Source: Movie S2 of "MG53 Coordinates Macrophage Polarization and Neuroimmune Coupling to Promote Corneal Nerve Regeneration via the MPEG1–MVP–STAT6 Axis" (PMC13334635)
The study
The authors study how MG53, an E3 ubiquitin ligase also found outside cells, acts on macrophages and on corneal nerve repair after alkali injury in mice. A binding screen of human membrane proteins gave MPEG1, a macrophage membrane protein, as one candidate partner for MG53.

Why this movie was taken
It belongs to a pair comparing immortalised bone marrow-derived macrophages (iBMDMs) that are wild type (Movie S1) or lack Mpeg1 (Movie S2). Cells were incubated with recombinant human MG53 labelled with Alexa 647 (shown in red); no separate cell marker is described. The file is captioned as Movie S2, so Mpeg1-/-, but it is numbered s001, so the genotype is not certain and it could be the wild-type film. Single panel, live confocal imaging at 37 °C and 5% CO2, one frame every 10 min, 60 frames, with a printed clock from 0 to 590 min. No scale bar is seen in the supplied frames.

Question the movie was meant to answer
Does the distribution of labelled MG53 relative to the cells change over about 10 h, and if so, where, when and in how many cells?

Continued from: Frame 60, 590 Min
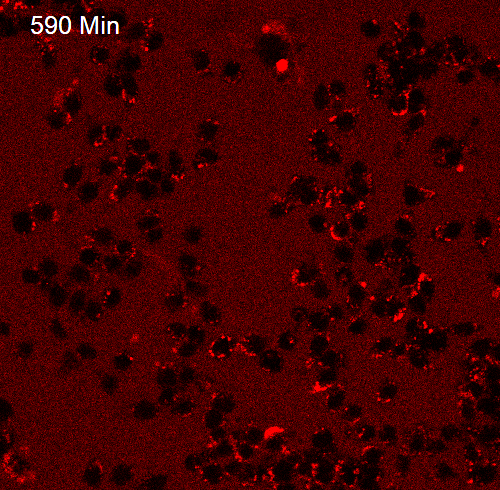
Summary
Macrophages in culture continually sample the fluid around them, so MG53 in the medium can bind their surface or enter by endocytosis. At 0 min almost all the MG53 is outside, and the intact cells exclude it. The first faint puncta appear by 10 min and brighter ones by 30-40 min. Loading then rises slowly through most of the ten hours: about one cell in six has a clear punctum at 150 min, a quarter at 240 min, a third at 290 min and about six in ten from 500 min on. About three quarters of the final punctate signal arrives after 240 min. Loading stays strongly uneven, with packed and unlabelled cells in one bath.

Meanwhile the cells crawl, regroup and repeatedly turn the signal into clumps, rosettes, rings and crescents, often within 10 min, so single steps hide the slow gain. Most cell bodies still exclude MG53, and the bath is not visibly depleted. Delivery to endosomes and lysosomes is probable; in endothelial cells, blocking clathrin or depleting caveolin-1 reduced MG53 entry (PMC11850094). Surface clusters remain possible, because many puncta border the dark bodies.

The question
Yes, the distribution changes: MG53 goes from almost wholly extracellular to concentrated in puncta and caps on or in many macrophages. Of roughly 110-140 cells in the section, about 1% are marked at 0 min, about 32% at 290 min and about 60% at the end. These are automated counts from one optical section, so they depend on threshold and are rough in crowded groups.

The movie shows timing and unevenness, but without a membrane or organelle marker it cannot separate uptake from surface binding. The companion film, captioned wild type (Movie S1), loads much faster and more heavily: many cells are densely spotted by 150 min, and several become filled around a dark nucleus by 200-290 min. Relative to the starting dark cell area, its bright signal is about 20 times higher at both 150 and 590 min. If the captions are right, accumulation does not require Mpeg1 but is strongly reduced without it. There is one film of each, the companion has fewer, larger-looking cells, and this film's genotype is inferred from its caption.

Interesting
1. The companion cells gather far more MG53. MPEG1 lies mainly in endosomes and phagolysosomes, with some at the plasma membrane facing outward (PMC7593815), so it could capture MG53 at the surface or help retain it inside. The difference between the films is clear; that Mpeg1 causes it is plausible but unproven. Test with matched density and magnification, replicate clones, Mpeg1 re-expression, surface binding at 4 °C and dextran or transferrin uptake as controls.

2. Some cells keep one-sided MG53 caps for 20 min or more (540-590 min), even while moving. The pole could be lysosomes near the centrosome or surface MG53 swept to one end. A lasting pole is moderately likely. Test with membrane, lysosome and centrosome markers, surface quenching, and microtubule or actin inhibitors.

3. An MG53-filled body stays with one large cell from about 250 to 590 min, shifting from its upper side round to its underside, without visible engulfment. From about 400 min a more diffuse body also lies at the cell's far side, apart from a gap at 490-510 min. The filled body may be a dying cell whose permeable membrane admits MG53, held by a macrophage that fails to engulf it. Association is likely; identity and any defect are guesses from one example. Test with a viability dye, annexin V, z-stacks and an efferocytosis assay in both genotypes.

